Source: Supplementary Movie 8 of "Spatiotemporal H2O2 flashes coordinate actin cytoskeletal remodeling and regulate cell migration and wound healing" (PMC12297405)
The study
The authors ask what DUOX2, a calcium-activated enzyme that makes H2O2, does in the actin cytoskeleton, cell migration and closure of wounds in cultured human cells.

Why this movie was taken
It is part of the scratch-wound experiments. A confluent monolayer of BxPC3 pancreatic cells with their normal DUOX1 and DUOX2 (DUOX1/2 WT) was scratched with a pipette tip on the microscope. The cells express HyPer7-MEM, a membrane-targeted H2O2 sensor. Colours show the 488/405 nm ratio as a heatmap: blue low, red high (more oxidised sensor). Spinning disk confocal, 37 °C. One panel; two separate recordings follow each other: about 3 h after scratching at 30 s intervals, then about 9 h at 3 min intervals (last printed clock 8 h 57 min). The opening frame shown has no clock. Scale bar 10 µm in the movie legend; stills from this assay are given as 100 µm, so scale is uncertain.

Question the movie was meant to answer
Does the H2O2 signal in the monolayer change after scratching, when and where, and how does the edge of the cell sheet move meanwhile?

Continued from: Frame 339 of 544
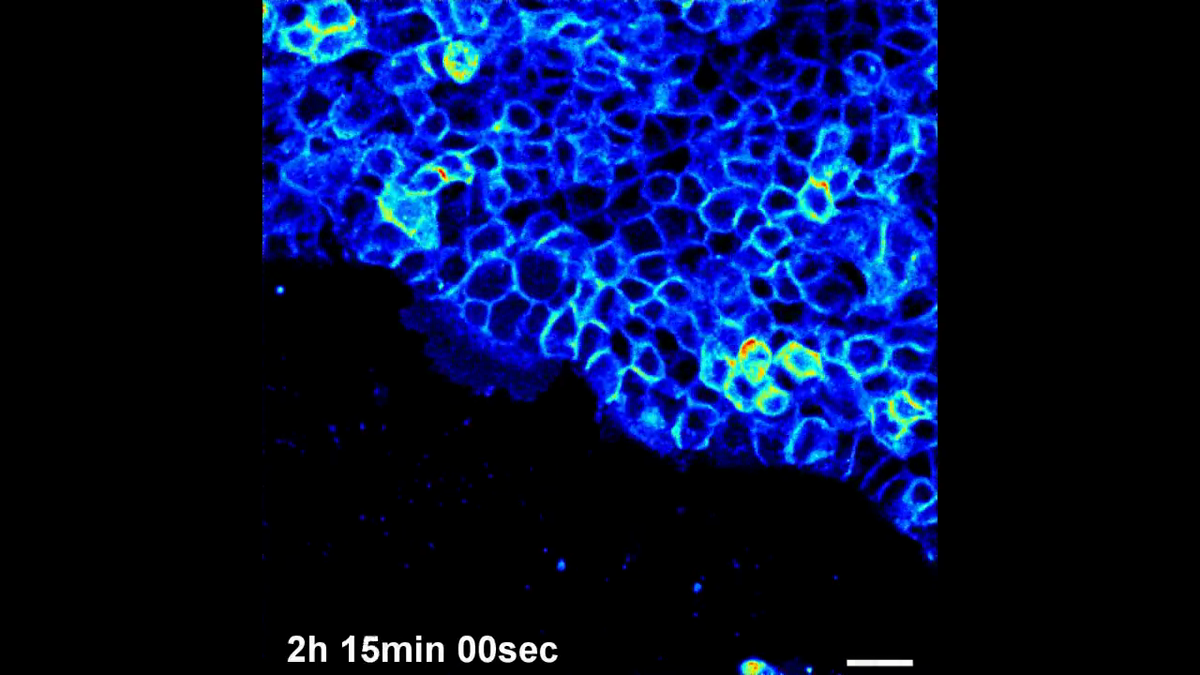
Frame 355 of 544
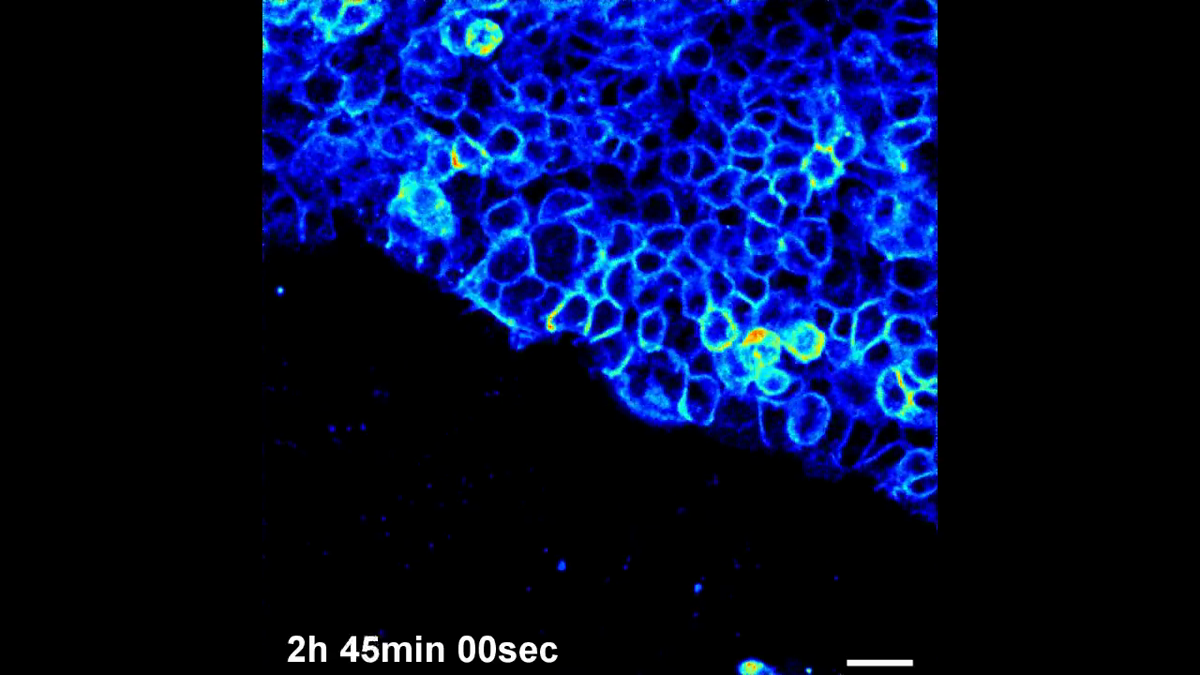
The edge cells lose their lamella twice more, so the withdrawals recur every 20 to 30 minutes or so. The broad sheet is ragged by 2 h 21 min and gone by 2 h 24 min. The same group restarts a short fringe by 2 h 30 min, spreads it widely at 2 h 36–39 min, then is stripped to a taut border with fine points by 2 h 45 min. Rebuilding takes about 12 to 15 minutes but collapse only 3 to 6, suggesting bursts of actin assembly ended by contraction or adhesion failure.

Both collapses coincide with higher HyPer7-MEM ratios. At 2 h 24 min hot patches line the bared border and a flanking contact; these cool as the lamella returns, and at 2 h 45 min the border and another flanking contact rise again. Brief local H2O2 production might promote retraction, or stretch and calcium entry during retraction might activate DUOX. In keratinocytes, PIEZO1 gathering at the wound edge precedes local retraction (PMC8577841), which makes a calcium step plausible but is not seen here. Sampling cannot order the events, and folded membrane replacing dim lamella could bias the ratio.

Meanwhile the sheet slides back about two-thirds of a cell width, deeper rows included.

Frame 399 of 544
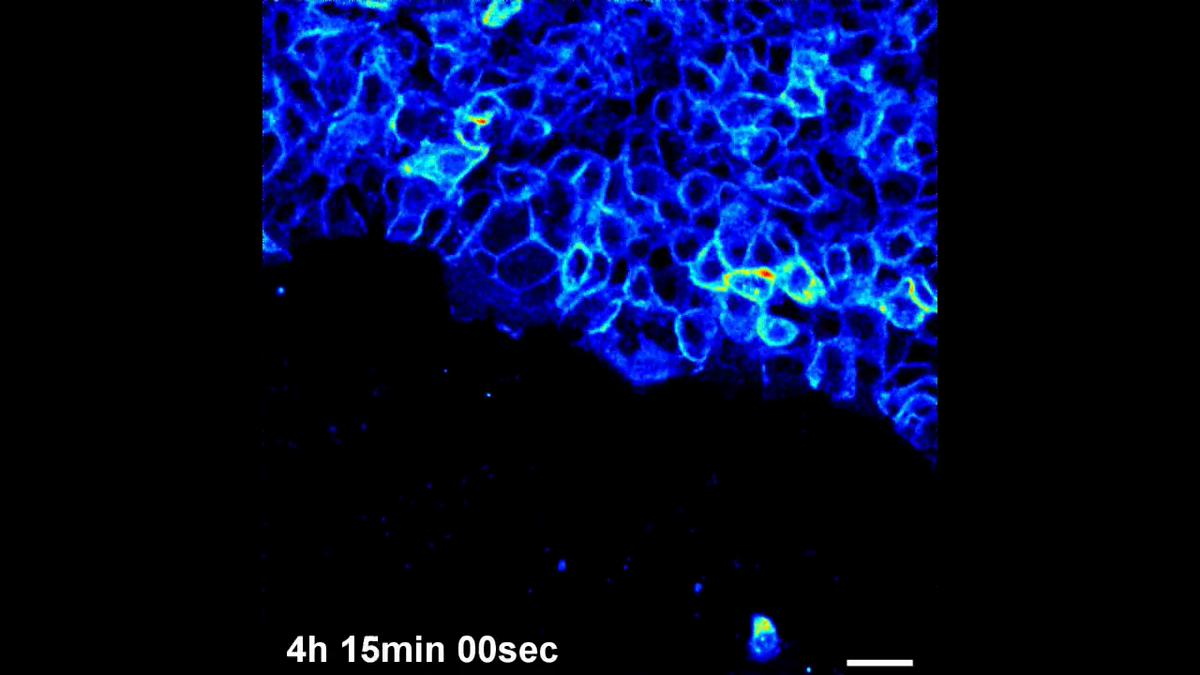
The sheet's long recoil ends at different times along the edge. The far-left margin stops by about 3 h, then fills a notch and inches forward; right of the protruding group, the margin and deeper rows still slide back by one and a half to two cell widths, slowing after about 3 h 45 min and creeping until near 4 h 15 min. Tissue tension may have relaxed locally, or adhesions at the front may now balance it.

The large, low-ratio cells support the second idea: their lamella spreads by 3 h, withdraws to a narrow fringe by 3 h 15 min, then stays broad from 3 h 24 min, ending the cycles of collapse. Because the bodies behind still drift back, it anchors rather than advances the sheet, if it bears load at all.

The 3 h 15 min withdrawal leaves no hot border; as it is only partial, it weakens my link between collapse and HyPer7 oxidation less than a full one would. Strongly oxidised contacts have become scarce across this sheet since the recording began, both near the edge and deep, so H2O2 supply may have fallen or reduction recovered, though bleaching and focus could contribute. The near-edge oxidised cap persists as its cells flatten, while a deep rosette cools, so redox state still follows individual cells.

A loose cell in the gap moves toward the sheet past stationary debris, its sheet-facing end more oxidised; it may be crawling, but drift is possible.

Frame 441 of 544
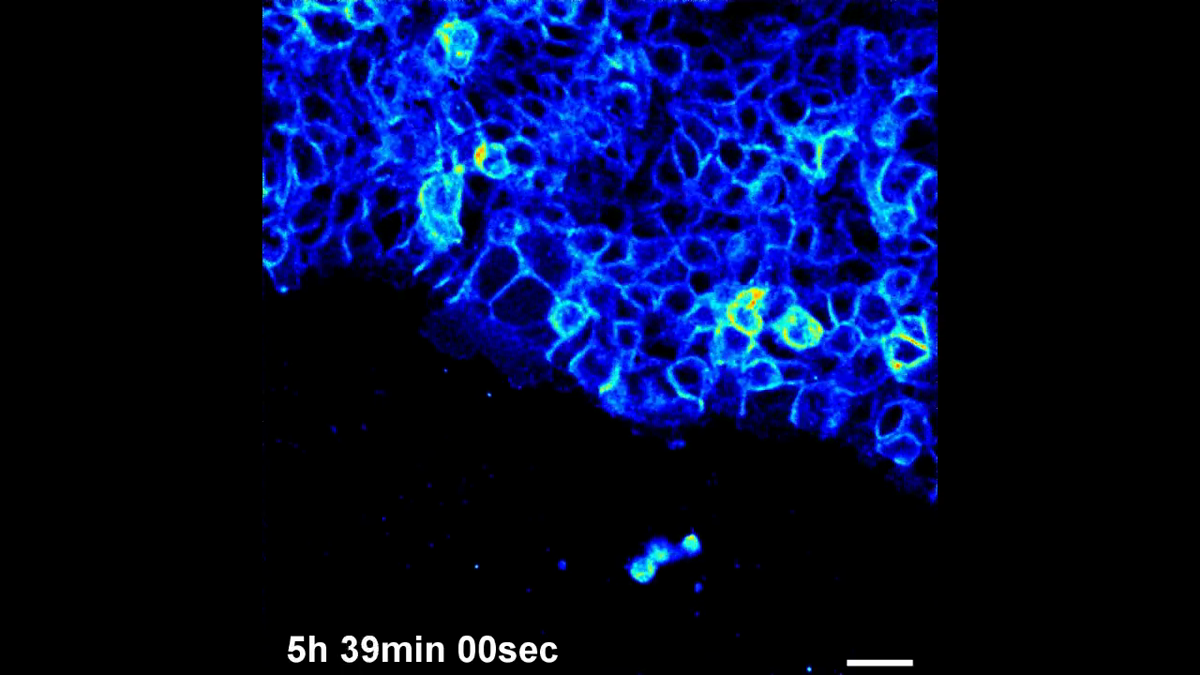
The recoil has reversed: for the first time in this recording the whole sheet is moving into the gap, and the turn begins behind the edge. Rows several cells deep in the centre and right start forward between about 4 h 15 and 4 h 40 min, when the margin there is still pausing or creeping back; the central margin follows from about 4 h 30–45 min, the right soon after and the far left only after 5 h. By 5 h 39 min the centre has advanced about one and a half cell widths, with deeper rows ahead of the edge, the right about one, and the far left about two-thirds. Debris stays put, and the left margin reaches one speck of it. The large, low-ratio cells keep a broad lamella while their bodies move forward by over a cell width. Because followers move first and furthest, crawling or pushing by deeper cells probably starts the advance; the leaders' lamella may hold ground rather than tow the sheet.

Advance brings no wave or general rise in HyPer7 oxidation. The near-edge cap persists as its cells change shape, while a deeper contact heats by 5 h 9 min and cools by 5 h 39 min.

The loose cell moves sharply toward the sheet after 5 h 9 min, then stretches into three linked lobes. Active crawling becomes likelier than drift, although fragmentation is possible.

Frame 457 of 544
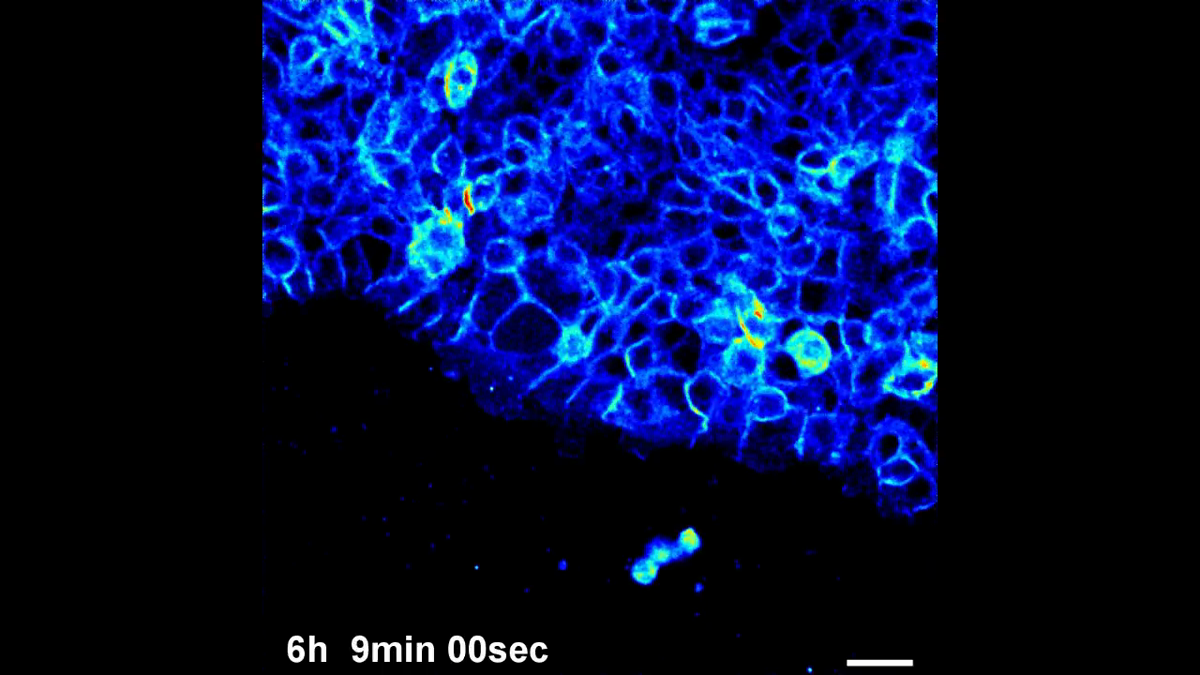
The sheet keeps closing, and cells well behind the margin are joining in rather than merely being dragged. On the left, deeper rows move steadily by about a cell width while the large, low-ratio edge cells advance somewhat less and the far-left margin only slightly. That tissue is therefore compressing toward the front, probably through deeper cells crawling or pushing; pulling by leaders alone should stretch it. The right half moves more uniformly. The leaders' lamella narrows and broadens but never collapses, and now covers a debris speck that lay in the gap.

HyPer7 oxidation still shows no wave. A contact behind the left edge sharpens into a hot line by 6 h 9 min. In the right-hand cluster, hot borders outline one cell by 6 h, then narrow again. Its oxidised neighbour rounds and changes from rim to filled disc, perhaps entering mitosis or rising out of plane.

The loose cell stays three-lobed and almost still, weakening my crawling interpretation; blebbing or fragmentation is now at least as plausible.

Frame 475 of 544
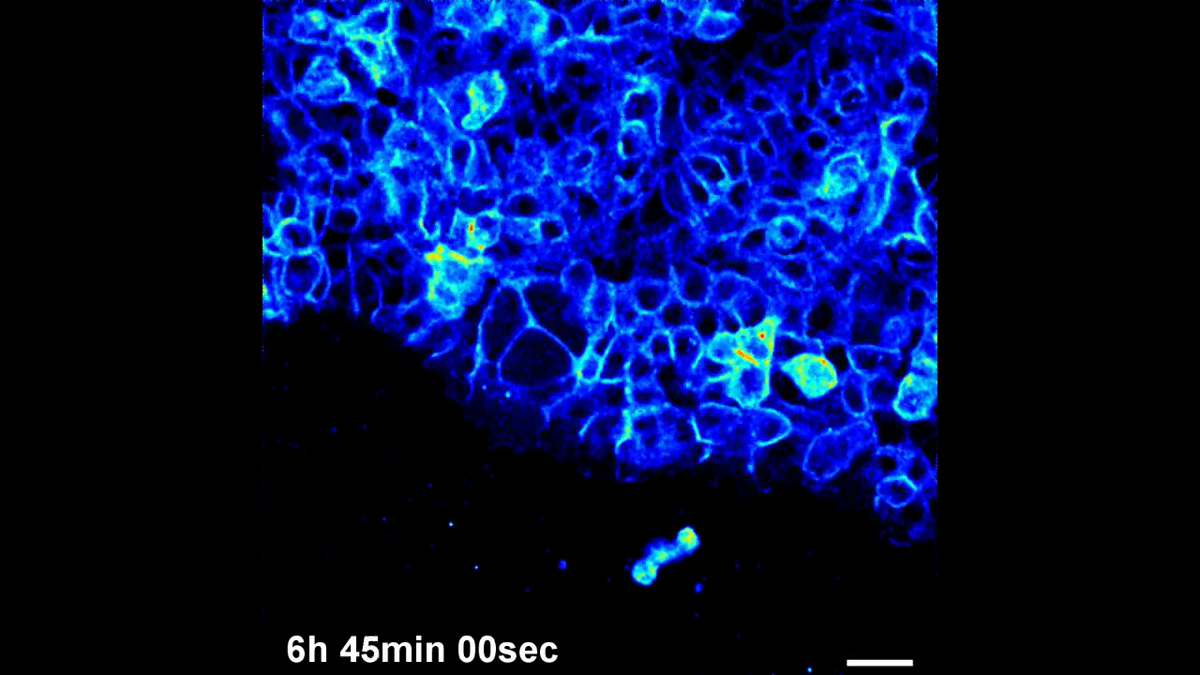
The sheet is still closing, and the tissue near the front now outpaces the rows behind it. On the right, edge and near-edge cells advance by over half a cell width, while the deepest trackable cells move roughly half as far, so this tissue is stretching. That favours pulling by the front here. On the left, the oxidised cap again gains on the large, low-ratio leaders, so crowding persists there. The leaders keep their lamella throughout.

In the hot cluster, one cell draws out a rear spike with an oxidised tip by 6 h 27 min, then shortens it after 6 h 33 min. It was probably a trailing attachment stretched and then released or contracted. The rounded neighbour becomes teardrop-shaped without dividing, which weakens my mitosis suggestion.

HyPer7 oxidation still moves among individual contacts, without a wave: the left hot line shrinks to a spot while the cap's rear border sharpens. The loose cell stays three-lobed and still.

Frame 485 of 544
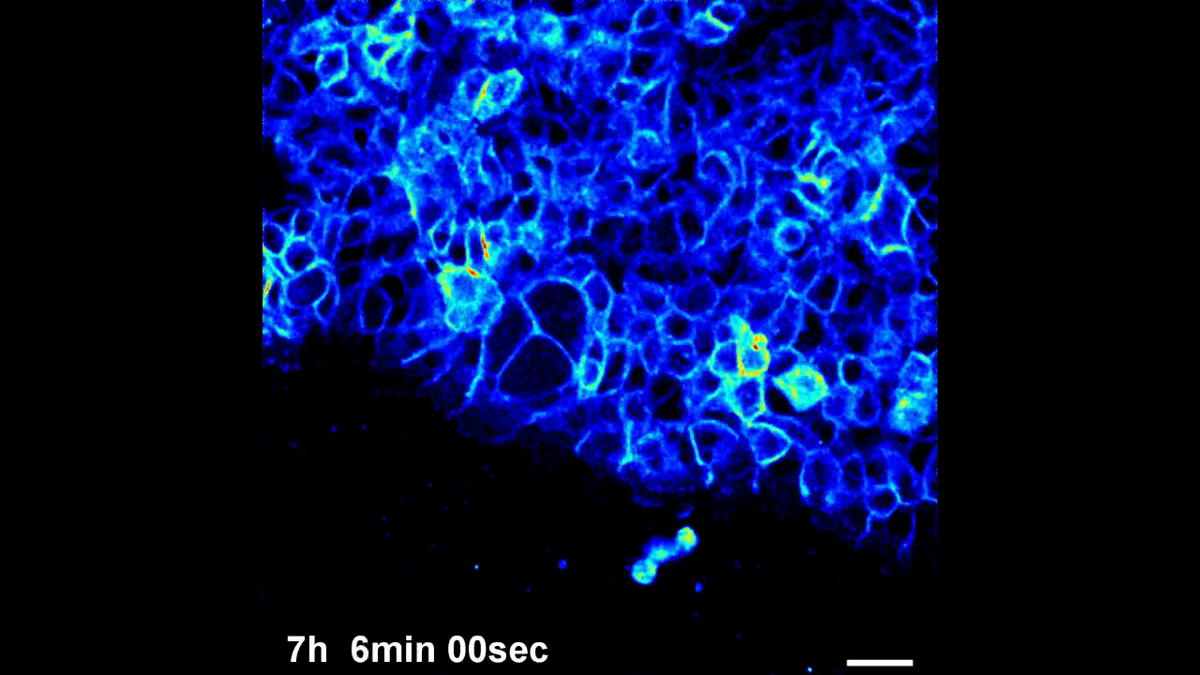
The sheet keeps closing, now along the far-left margin too, which advances by about half a cell width. On the right, edge cells move about as far while the oxidised cluster behind them moves less, again suggesting stretch by a pulling front. Behind the leaders, the oxidised cap keeps gaining on the large, low-ratio cells, so local crowding persists there. A central lamella spreads toward the still, three-lobed loose cell.

In the right-hand cluster, one cell rounds up between about 6 h 51 and 6 h 57 min. Its short hot contact gives way to an oxidised rim with a hot spot, and a bleb-like bump is clear by 7 h 6 min. Cortical contraction is likely; early extrusion or death is possible. Its oxidised neighbour instead becomes angular without dividing, further weakening mitosis.

HyPer7 oxidation also lengthens along a contact behind the cap and sharpens at a much deeper contact by 7 h 3 min. These separate sites favour local redox changes over a wave spreading from the wound.

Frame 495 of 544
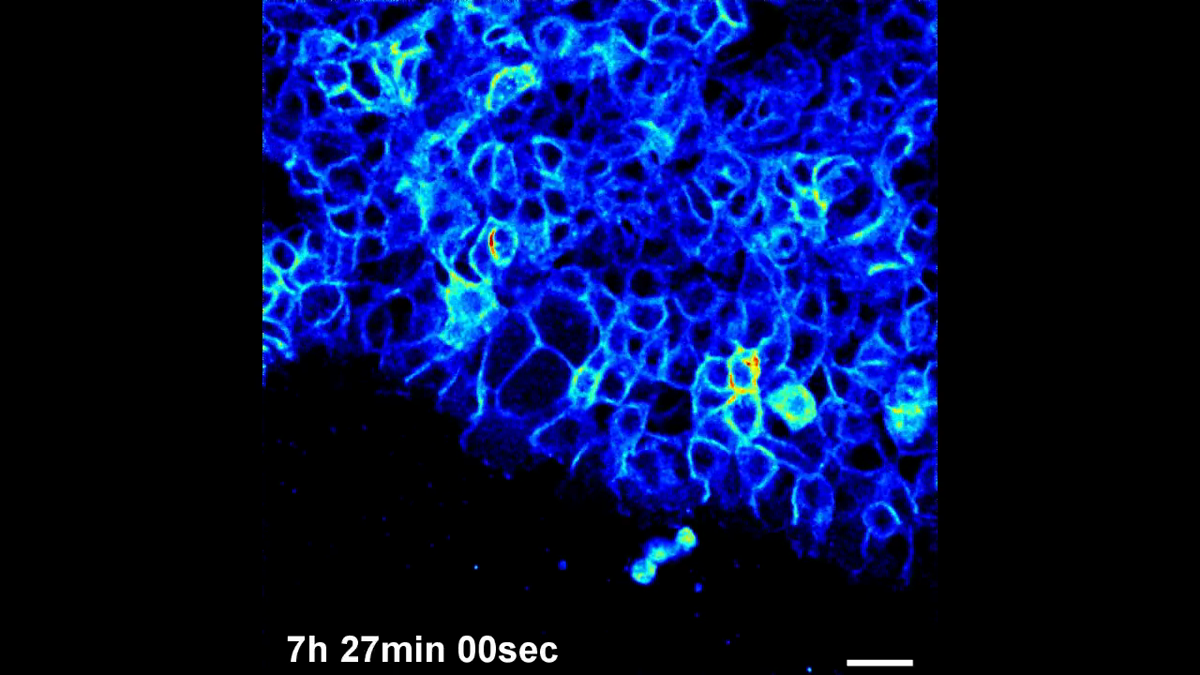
The sheet is still closing, and the large, low-ratio leaders now extend their front faster than they move their bodies. Their lamella pushes out by more than half a cell width while the cell bodies follow by about a third, so protrusion probably sets up new adhesions ahead of traction. The oxidised cap lengthens toward the gap instead of gaining on them, so crowding behind them has eased. On the right, edge cells and the oxidised cluster advance similarly, with an uneven response deeper in.

The cluster cell that had rounded becomes angular by 7 h 12 min and keeps broad contacts with its neighbours, which weakens my suggestion of early extrusion or death; a transient contraction fits better. Its HyPer7 hot spot persists, and its side and lower contacts become more oxidised by 7 h 27 min.

Behind the cap, the hot contact becomes a crescent on one side of a small rounded cell, while the contact bordering the cap cools after 7 h 15 min. Such neighbouring, opposite changes again favour local redox control over a wave.

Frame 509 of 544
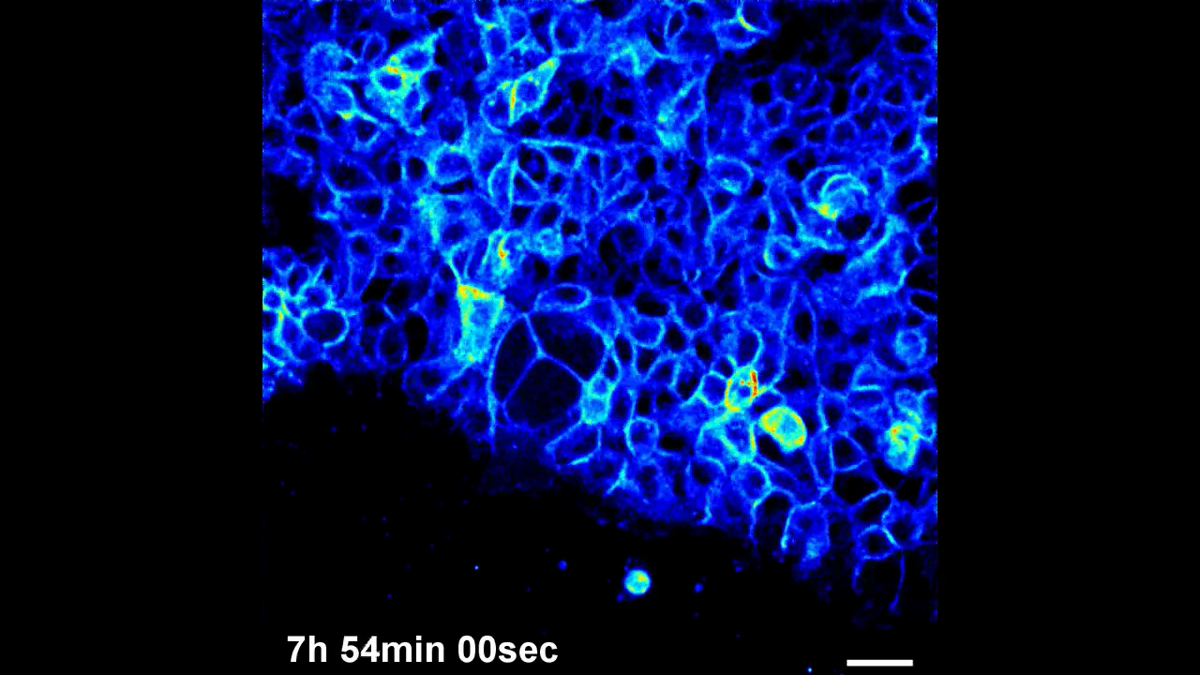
The sheet is still closing, but the large, low-ratio leaders have slowed: right-hand edge cells advance by over half a cell width while the leaders' bodies move only about a quarter. The oxidised cap behind gains on them slightly and a neighbour lies flattened along their rear border, so crowding there has probably returned.

In the right-hand cluster, the cell that had become angular rounds again between about 7 h 45 and 7 h 51 min, while HyPer7 oxidation forms a nearly complete rim; its lower part cools by 7 h 54 min. Repeated contraction fits best, and this second rounding also accompanies oxidation, though cause and effect are unresolved. Its disc-like neighbour becomes more oxidised, without dividing.

The cap's rear border heats by 7 h 45 min as the nearby crescent shrinks and cools, again a local exchange without a wave.

The loose cell becomes a single sphere between 7 h 30 and 7 h 36 min, little larger than one former lobe. Fragmentation is therefore likelier than lobes being reabsorbed, though some material could lie out of plane.

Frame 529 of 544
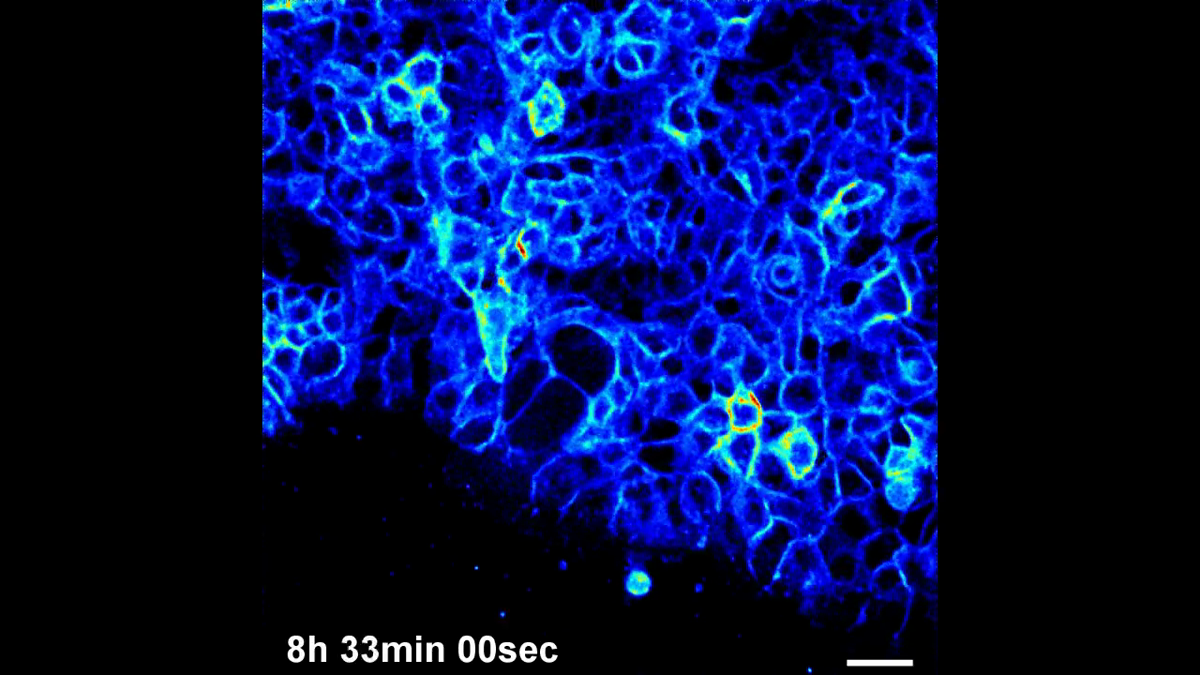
The sheet is still closing, and the large, low-ratio leaders have picked up but lag their flanks: their bodies advance by roughly two-thirds of a cell width, while the far-left margin and right-hand edge each gain about a whole one. The deepest rows shift less than the margin nearly everywhere, so pulling from near the front probably dominates again, though these leaders are not the fastest part of it. The oxidised cap tapers into a wedge beside the leaders, suggesting it is squeezing along their flank rather than simply piling up behind them.

In the right-hand cluster, the repeatedly contracting cell narrows by 8 h 9 min, then broadens, and HyPer7 oxidation outlines almost its whole border by 8 h 33 min. Its disc-like neighbour develops a hot crescent by 8 h 9–15 min, shows a clear rim around a dimmer interior at 8 h 21 min, then becomes angular without dividing. It had probably bulged out of plane and is settling, making mitosis unlikely.

The cap's rear border cools as a contact just behind it becomes strongly oxidised by 8 h 9 min and stays so; a deeper right-hand contact sharpens from 8 h 21 min. Oxidation remains local, without a wave.

